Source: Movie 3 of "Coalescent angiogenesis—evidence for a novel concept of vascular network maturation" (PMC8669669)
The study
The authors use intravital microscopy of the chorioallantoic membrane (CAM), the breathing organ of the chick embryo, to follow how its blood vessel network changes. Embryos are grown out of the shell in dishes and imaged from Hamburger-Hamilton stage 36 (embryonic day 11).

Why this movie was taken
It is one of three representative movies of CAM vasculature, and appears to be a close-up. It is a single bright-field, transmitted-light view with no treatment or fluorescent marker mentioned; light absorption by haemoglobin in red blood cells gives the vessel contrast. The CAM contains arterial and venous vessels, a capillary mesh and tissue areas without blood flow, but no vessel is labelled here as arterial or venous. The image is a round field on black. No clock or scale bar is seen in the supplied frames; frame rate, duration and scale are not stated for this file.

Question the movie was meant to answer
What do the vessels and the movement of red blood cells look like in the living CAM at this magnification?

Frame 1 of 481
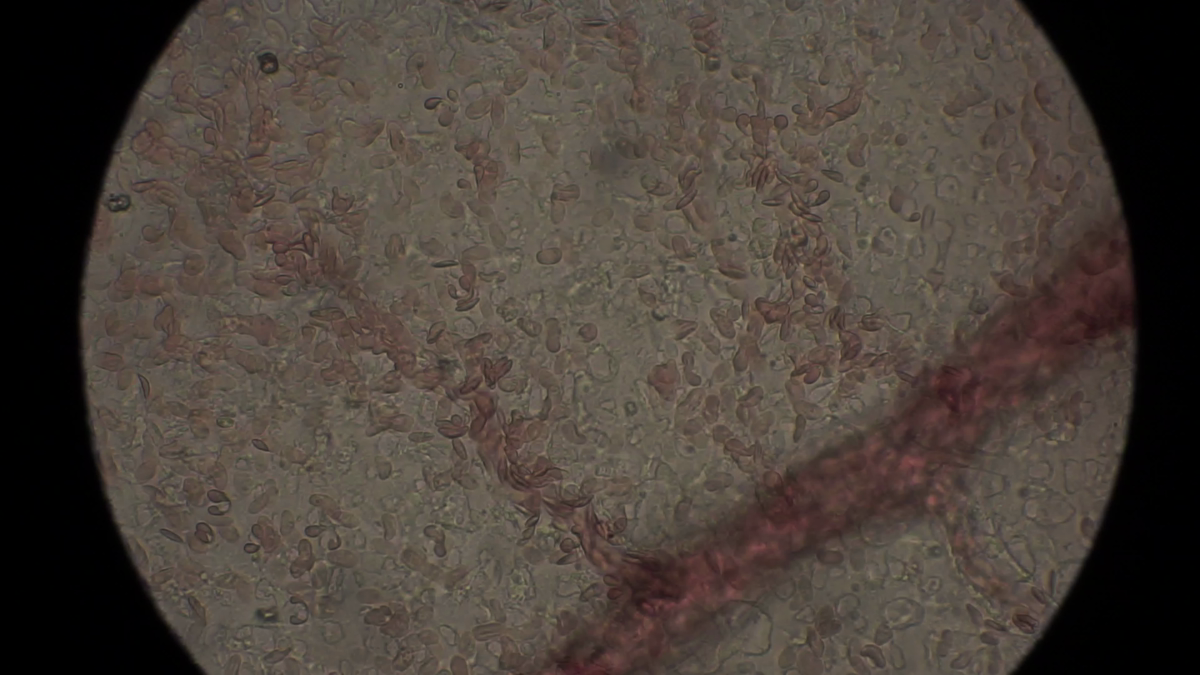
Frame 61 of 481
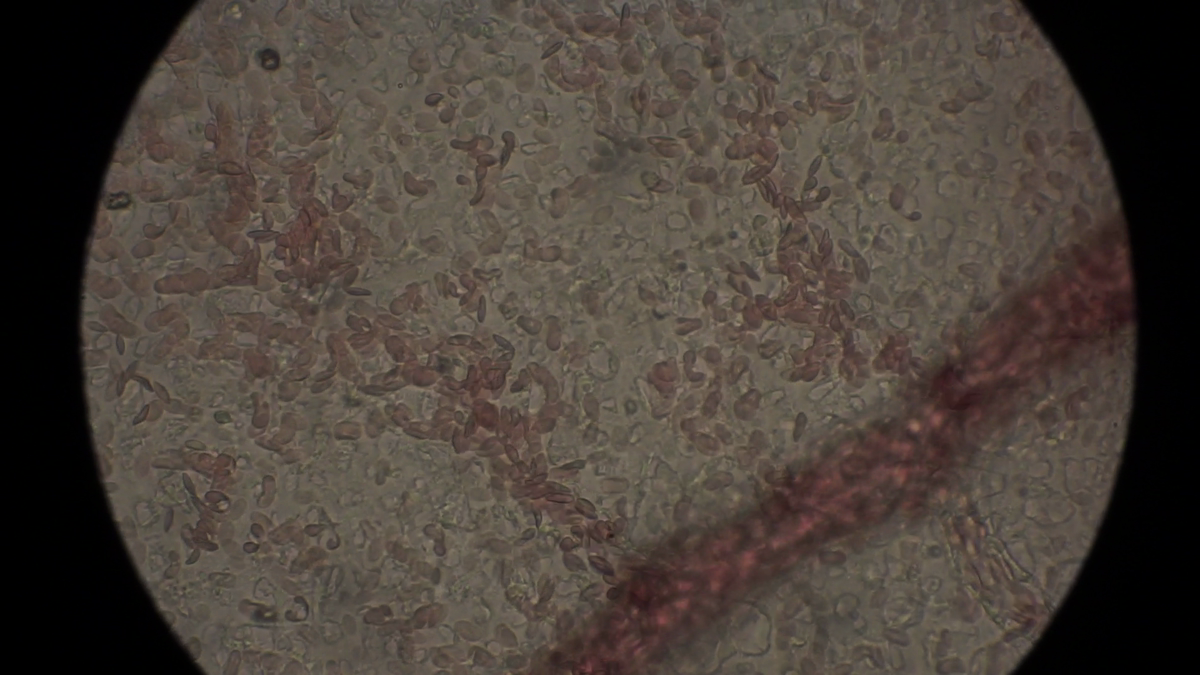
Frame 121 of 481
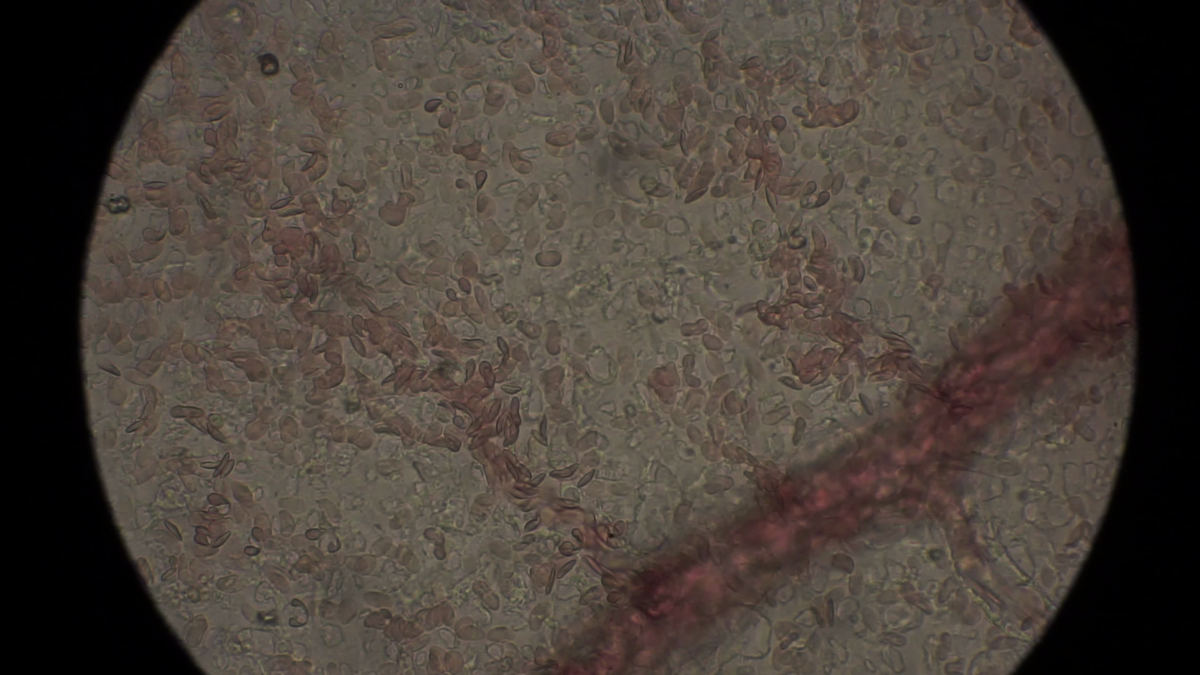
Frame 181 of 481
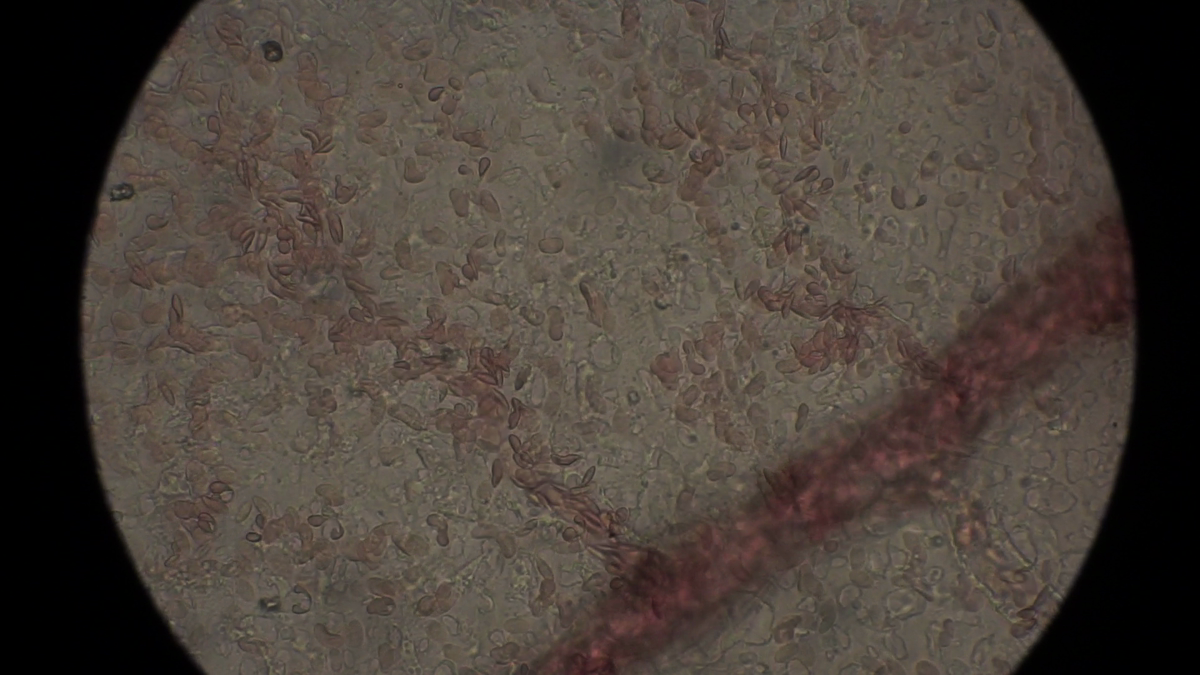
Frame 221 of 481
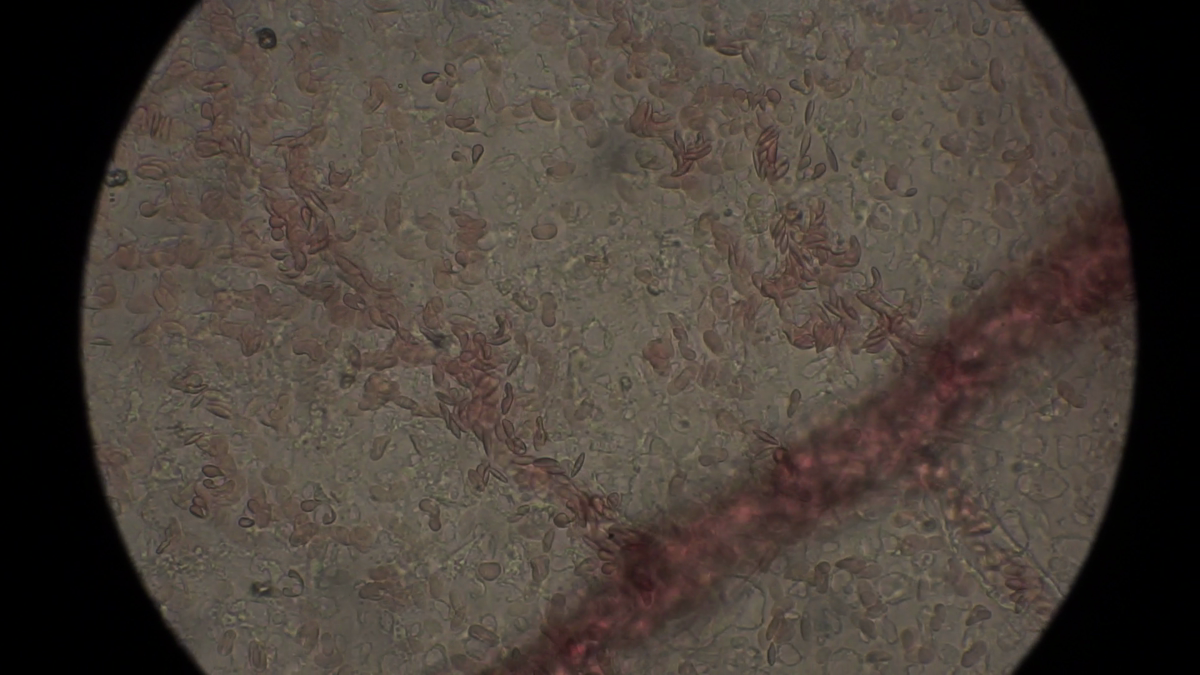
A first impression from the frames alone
Pulsatile arteriole, but red cells enter its branches in irregular trains without the heartbeat rhythm. Frames: the trunk slows about every 17.5 frames, yet branch mouths gap, refill and crowd irregularly. The two main branches fill out of step (310-355), and in the branch farther along a change at the mouth reaches the body about 12 frames later. Knowledge: red cells partition unevenly at bifurcations, and network models predict spontaneous haematocrit fluctuations. Inference: grouping arises at the take-off or from back-pressure when released cells jam in the mesh (402, 458), rather than from the pump. Cell content is not velocity, so speed in the branches could still pulse.

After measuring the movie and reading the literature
Heartbeat paces red cell delivery into arteriole branches
In one film of a chick embryo's breathing membrane, red cells fill two small arteriole branches unevenly, but their speed, and so their estimated delivery, rises and falls with the heartbeat, as ordinary blood flow predicts.

Missing first: cells were not counted one by one, the third branch could not be tracked, and the cause of the uneven spacing was not tested. What follows concerns two branches of one arteriole.

The chick CAM is a breathing organ fed by a beating heart. The first reader saw a pulsing trunk whose side branches fill and empty irregularly, and inferred that grouping arises at the take-off or from back-pressure rather than from the pump. The visible part is half right; the inference is not supported.

After registration, kymographs show blood leaving the trunk into both branches: a feeding arteriole. Trunk speed pulses every 17.5 frames, as the reader estimated. Haemoglobin content locks to that pulse in 0 of 7 branch regions by one null, with 2 of 7 marginal, at about 3%, by another; the trunk itself has a weak 2.6% content pulse. Injected pulses of 4-5% sit at the mouth threshold and 8% is clear. So the irregular filling is real, though a small hidden rhythm is possible.

But content is not delivery. Cell speed follows the pulse in 5 of 5 segments by one null and 4 of 5 by the stricter one, by 24-40%, peaking one to two frames after the trunk. Direct correlation with trunk speed passes in only 2 of 5. Content times speed, a flux proxy, locks in 5 of 5 by both nulls. At the right-branch mouth flux swings from 0.67 to 1.46 of its mean while content stays within 4%; static tissue barely moves. Movie 2 agrees: speed locks in 7 of 8 vessels tested with at least one reference, content in none, although a large ninth vessel, untested for locking, had a content peak at the heart rate.

The simplest account is textbook flow: a faster stream with the same spacing carries more cells per second but leaves the number in view unchanged. Gaps travel with the blood, since short-range lags grow with distance. There is little clustering at the mouths beyond a few cell lengths and a mild, unexplained excess farther down. The branches fill independently, not alternately. No jam-to-gap link passed its null, though the right branch came close and the clip lasts only 9.6 s.

The source supplement mentions velocity differences and preferred pathways here; no time course was found. Uneven partition with fluctuating flow is known, nearest in mouse brain, and heartbeat-phase flow has been filmed in CAM. The finding is ordinary; the claimed independence of delivery from the heart should be dropped.

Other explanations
1. Branch delivery decoupled from the heart (finder's title). For: content does not clearly lock. Against: flux proxy locks in 5 of 5 segments, close to the finder's own refutation criterion, except that cells were not counted. Likelihood 0.05.

2. Back-pressure from jams sets the mouth gaps. For: cells slow and bunch in distal B2; B2 distal content precedes its own slowing by 38 frames (r -0.55, null 0.51), one marginal hit among many tests and not a mouth gap. Distal speed against mouth content comes near its null in B2 (0.49 / 0.53). Against: it does not pass there, nor in B1 (0.32 / 0.58). A 9.6 s clip has little power for slow effects, so this is undemonstrated rather than excluded. Likelihood as main cause 0.1.

3. Self-sustained haematocrit oscillation between branches. For: models predict it in some networks. Against: no significant correlation or alternation between the two mouths. Slow periods untestable. Likelihood 0.03.

4. Focus or tissue motion. For: raw tissue motion is pulse-locked (R2 0.19). Against: it was removed, static tissue shows <= 0.09 px/frame against about 1-2 px/frame in the branches, and focus correlates weakly with content. Likelihood of explaining the speed lock 0.03; it may explain some individual visual gaps.

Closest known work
Nearest: PMC6750893 (opened in passages). Same: capillary flow fluctuates because red cells partition unevenly at bifurcations; it cites work on cardiac-dependent pulsatile flow. Differs: mouse brain, mainly time-averaged, daughter velocities anticorrelated in an example, which I did not see in branch content.

PMC6303259 (opened in passages): same tissue; flow filmed at 1000 fps around the heartbeat maximum; heartbeat tissue motion described. Differs: no branch content time series in the passages read.

PMC12822393 (opened in passages): heartbeat pulsatility of flow in mouse cortical microvessels. Differs: species, method, no paired cell content in the passages read.

PMC9270315 (opened, first part): model of self-sustained haematocrit oscillation; none detected here.

PMC11480766 (opened in passages): cell lingering at a microfluidic bifurcation; in vitro, low haematocrit.

PMC7571285 and PMC6941945 (abstracts only): uneven cell partition in artificial networks.

What is left as new: only the paired content and speed measurement in two CAM arteriole branches, an expected result.

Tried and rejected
Three-spot registration failed when one spot left the field; two spots used. B3 and the upstream trunk gave unreliable speeds. Full-band trunk-to-branch speed correlation passed in 2 of 5 segments; phase locking was the main test. Trunk content to mouth content, mouth to mouth, and distal speed to mouth content did not pass their nulls. Mouth-to-body content lag did not pass at long range in B1 (0.21 / 0.30) or B2 (0.36 / 0.38, lag 34); short-range lags did in 10 of 12 pairs. RT in movie 2 not usable for speed; movie 1 not usable. No absolute scale, so speeds are px/frame; hertz relies on the stated 50 fps. No correction for multiple tests.

